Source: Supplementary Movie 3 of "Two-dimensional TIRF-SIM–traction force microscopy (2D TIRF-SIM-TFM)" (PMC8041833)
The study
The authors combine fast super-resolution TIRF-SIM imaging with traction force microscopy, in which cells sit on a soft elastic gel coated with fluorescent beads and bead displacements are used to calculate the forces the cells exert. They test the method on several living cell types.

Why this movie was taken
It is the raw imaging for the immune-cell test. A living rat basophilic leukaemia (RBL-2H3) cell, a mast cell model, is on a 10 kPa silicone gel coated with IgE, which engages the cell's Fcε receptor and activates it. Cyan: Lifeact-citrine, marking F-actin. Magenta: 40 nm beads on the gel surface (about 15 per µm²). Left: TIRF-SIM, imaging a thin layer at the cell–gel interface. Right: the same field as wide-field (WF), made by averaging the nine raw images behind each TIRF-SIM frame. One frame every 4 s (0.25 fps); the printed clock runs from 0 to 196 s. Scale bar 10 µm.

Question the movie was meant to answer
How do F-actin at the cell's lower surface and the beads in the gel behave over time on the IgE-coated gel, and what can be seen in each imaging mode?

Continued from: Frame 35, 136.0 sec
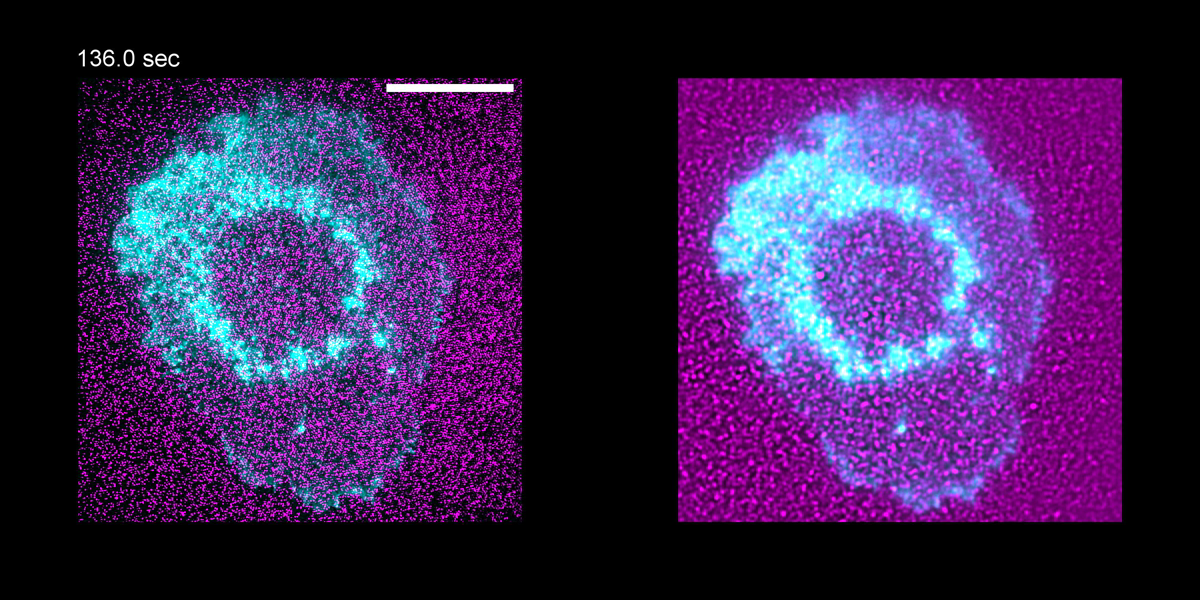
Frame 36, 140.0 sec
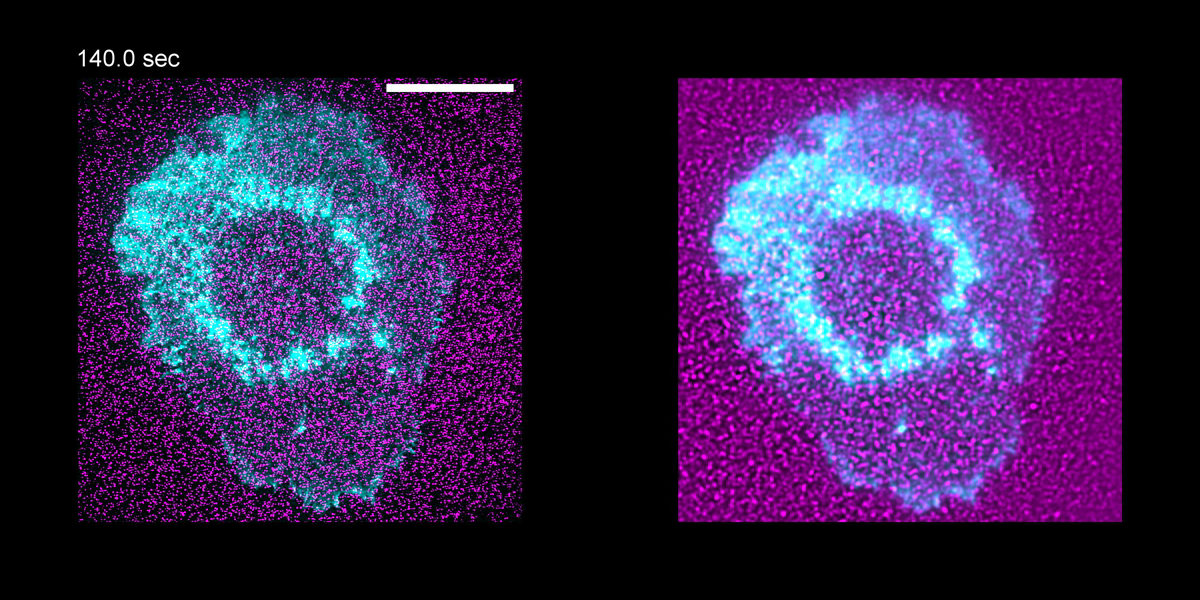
The mast cell keeps its ring, cleared centre and footprint over these 4 s, and its actin-rich sheet at the lobed margin persists without spreading further. Within the sheet, Lifeact looks less solid between the ring and the outer lobes, where a filament meshwork becomes visible, leaving the densest actin at the margin; the bulged edge holds its position. Wide-field shows little change, so the burst has not collapsed.

Much of the TIRF-SIM difference is probably focus: bead signal falls across bare gel while Lifeact sharpens and the marginal spikes stand out at unchanged sites. The continuous sheet I described at 136 s was therefore probably smoothed by blur in TIRF-SIM, although its wide-field counterpart supports real actin gain.

On the thin flank most spikes stay in place, so that margin neither advances nor retracts as a whole. The small point between them persists, about half a micron beyond its former edge, as a local protrusion rather than general spreading. Beads show no coherent displacement by eye, so the brightness change is not evidence of traction.

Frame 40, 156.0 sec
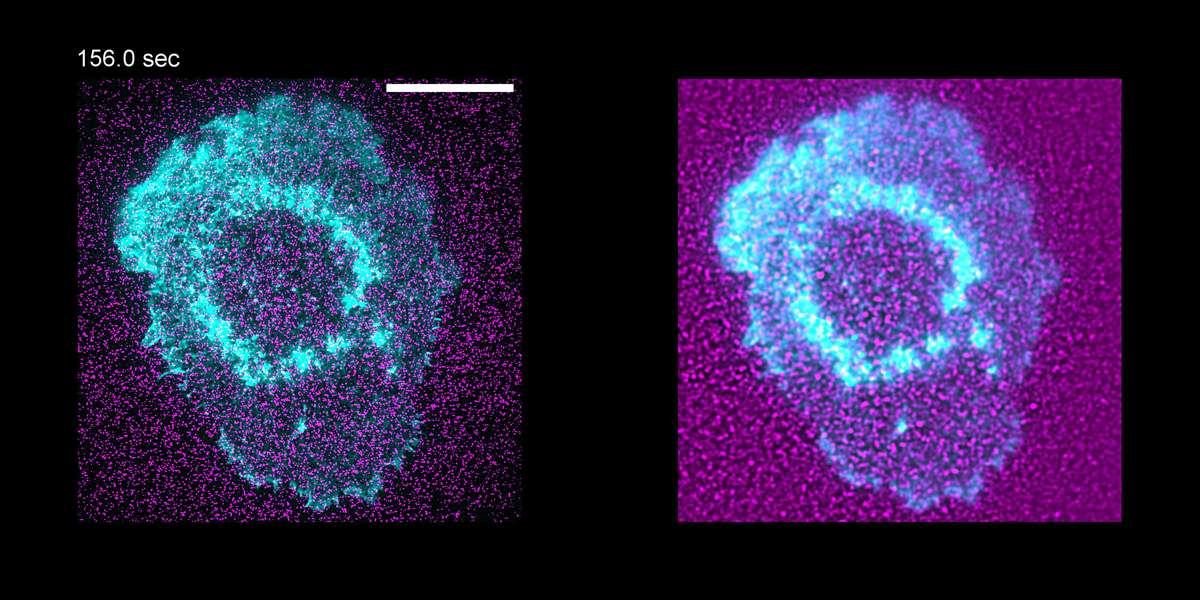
The mast cell shifts its contact-zone F-actin outward on the lobed side while it bridges a gap in the ring on the opposite flank. There, two clusters of clumps join into a continuous arc by about 144–148 s and stay joined in both imaging modes, so focus flicker is an unlikely cause. New assembly between existing sites is probable, although clumps spreading sideways could also close the gap. Lower gaps nearby remain open, so the fill is local, and the cleared centre keeps its size.

Beside the lobe that flanks the ring, Lifeact between ring and margin becomes looser and more granular by 156 s, but the outer band stays as dense as before. The burst has therefore thinned only on its inner side, while the total across the lobed lamella holds. Across the notch, small tongues extend and merge, so the margin there becomes almost smoothly convex. Diffuse actin also rises by about a fifth in the uppermost lobes, in wide-field too, so this is real gain and not only better contrast.

The small point on the thin flank advances about half a micron further and rounds into a lobe. Beads show no coherent displacement by eye, even beside the bridged arc.

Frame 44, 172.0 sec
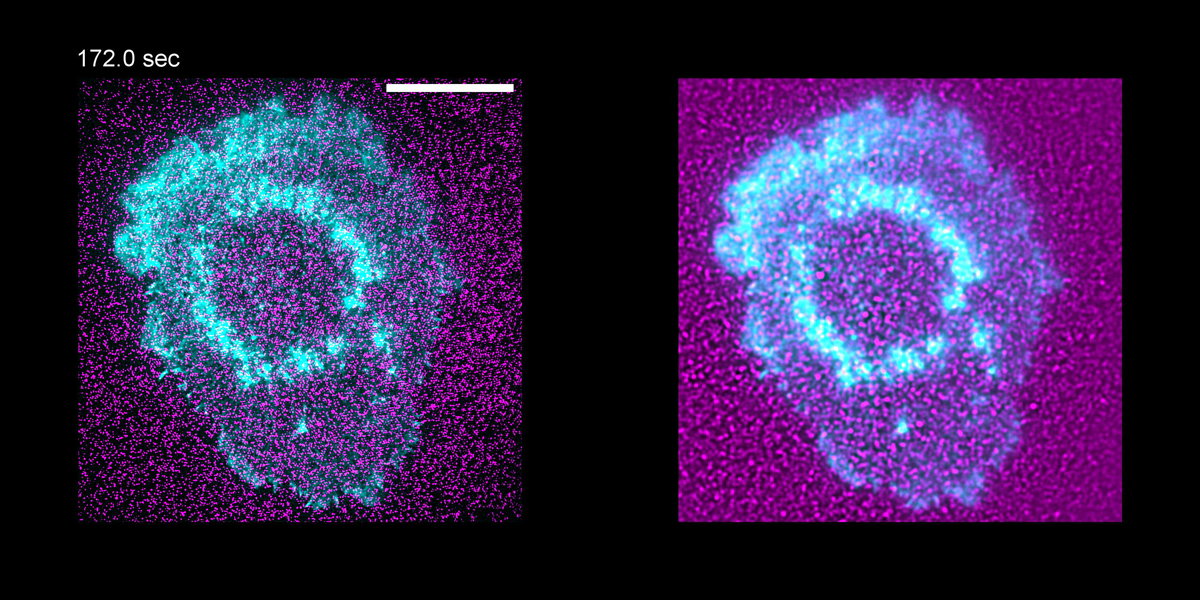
The mast cell thins the F-actin between its ring and the flanking lobe, leaving two actin zones there: the ring and an outer band that follows the lobes. The trough deepens gradually from about 164 s and shows by 172 s in wide-field too; Lifeact in it falls only about a tenth in this interval, so it is a partial loss, not a cleared gap. The ring's flank facing this side thins, while Lifeact strengthens in patches toward the uppermost lobes. Bead signal rises across bare gel at 172 s, so contrast may exaggerate the loss, but defocus would not move actin into this pattern. Branched filaments probably disassemble behind the margin while assembly continues near the membrane; inward flow or membrane lift-off could also contribute.

The notch between lobes deepens again by roughly half a micron, suggesting local retraction after the burst. The thin-flank lobe reaches its furthest extent, about a micron beyond the earlier margin, by about 168 s.

Outside the ring's broken side, a compact clump stretches into a streak toward its neighbouring spot, perhaps by new assembly or filament sliding. The bridged arc and cleared centre persist. Beads show no coherent displacement by eye.

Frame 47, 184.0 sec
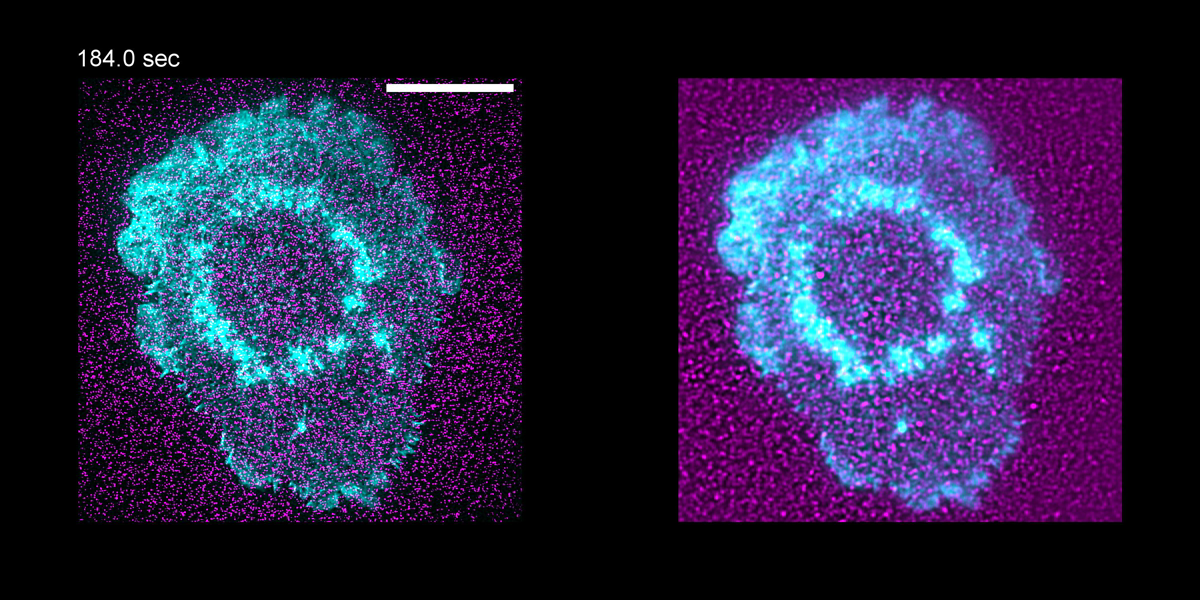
The mast cell stops advancing the lobe on its thin flank and outlines it with F-actin. The lobe, already a micron or so long, gains no ground after 172 s and draws back slightly, while a streak along its base strengthens from 176 s and its rim sharpens by 184 s in both imaging modes. The basal streak may be actin left at the former edge, or a fold or ruffle touching the gel.

On the opposite side, patches toward the uppermost lobes give way to long, curved filament bundles running roughly parallel to the margin. They appear from 176 s and are clear by 184 s, with no rise in total Lifeact, so existing actin is probably being aligned or revealed by sharper focus rather than newly assembled. In B cells, similar arcs are made by the formin mDia1 and contracted by myosin 2A (PMC9142150); neither is labelled here.

The lobe below the notch rounds up into a separate, actin-rich knob. The trough beside the ring persists, crossed by thin filaments. The ring keeps its cleared centre, but its bridged arc loosens and the gap partly reopens, and the streak outside it fades back toward a compact clump. Beads show no coherent displacement by eye, even beside the lobe.

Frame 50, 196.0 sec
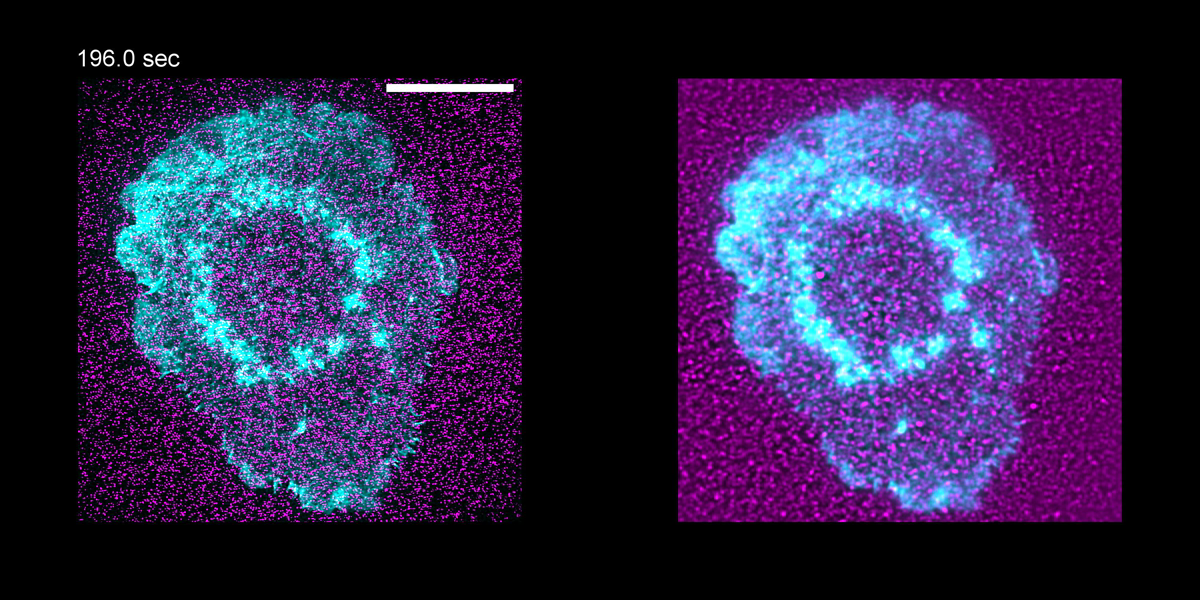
The mast cell ends the recording by organising its lobed-side lamella into long actin arcs around a persistent ring. Between the ring and the upper lobed margin, the bundles seen at 184 s lengthen and stand out more clearly to 196 s, while total Lifeact there falls slightly. Rearrangement of existing filaments therefore fits better than another burst of assembly; bundling by myosin or formin-built filaments is a guess. A few small foci appear beside the loosened ring arc, but its gap stays largely open.

The thin-flank lobe persists with a bright basal streak and a curved actin outline, and draws in slightly rather than advancing.

The cleared centre has neither closed nor been invaded: its diameter stays near 11 µm. In RBL cells on IgE-coated glass, reassembling actin closes the centre at about 12 nm/s (PMC6405992), which would have moved its border more than 2 µm over this recording, so this cell is probably held between the opening and closing stages.

Over these 196 s, actin reorganises within seconds to tens of seconds without obvious gel deformation. Beads beneath the ring and lobes stay within about 10–20 nm of their places, no more than beads on bare gel, so any changing traction is small or below what this movie resolves.

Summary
This mast cell rests on gel-bound IgE, which probably clusters its Fcε receptors and, as known from other mast cells, signals through Lyn and Syk to actin assembly. Throughout 0–196 s it keeps a clumped F-actin ring around an actin-poor centre about 10–11 µm wide, dotted with dim puncta. The lamella is much less stable. Lifeact there falls by a fifth to a third in the first 50 s, then recovers, so bleaching is not the main cause. From 56 to 92 s a thin, actin-poor sheet spreads across the notch in the lobed margin; it collapses by 104 s, leaving a dense actin edge. The lobe beside it spreads from about 92 s and fills with actin by 136 s, making lobed-side actin peak near 160 s. Actin then thins next to the ring but stays dense at the margin, and from 176 s long arcs appear in the upper lamella. On the thin flank, ring clumps bridge a gap by 148 s that partly reopens by 184 s, and a lobe pushes out from about 132 s, extends about a micron by 168 s, then stalls. Long-lived actin sites thus coexist with a lamella that protrudes, retracts and turns over within tens of seconds.

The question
The movie answers this partly. F-actin behaviour is clear: a persistent ring with a remodelling lamella and margin (0, 84, 104, 136, 172 and 196 s). TIRF-SIM resolves ring clumps, filament meshwork, arcs and most individual beads, while wide-field blurs them over a hazy background. Wide-field still shows the ring, notch sheet, 136 s burst and thin-flank lobe, which confirms them. When beads brighten across the field, as near 40, 92 and 136 s, they mask spikes and faint actin that are still present. Bead positions stay within roughly 10–20 nm, with no more movement under the cell than on bare gel and no pull toward or away from the ring. The authors' companion displacement maps likewise show mostly under 10 nm beneath the cell, with larger values of up to about 30 nm mainly toward the edges of the field. Changing traction is therefore small or unresolved, and steady traction present from the start would need a relaxed, cell-free reference.

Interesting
First, protrusion and actin density are out of step: sparse sheets spread first, and dense actin follows either collapse (notch, 104–120 s) or consolidation (flanking lobe, 124–136 s). Confidence is high for the order, low for the cause. A membrane marker with Arp2/3 and Rac or PIP3 reporters would separate assembly from changing gel contact.

Second, several ring clumps and an isolated spot under the thin lamella keep their positions for 196 s, although the spot dims by about half near 70 s and recovers by 108 s. They could be podosome-like adhesions, receptor-anchored assembly sites or the actin asters reported in activated RBL cells (PMC6405992). Confidence is high that they persist, low on identity. Co-imaging vinculin, Arp2/3 and labelled receptor, with photobleaching, would distinguish these.

Third, the centre stays open while arcs form outside the ring at the end. In RBL cells on IgE-coated glass, the centre opens and later closes (PMC6405992), and B cells build contractile myosin arcs (PMC9142150). The arcs might mark a change toward contraction, but confidence is low: they appear only from 176 s, as focus also sharpens. Longer imaging with myosin-II and granule markers would test it.

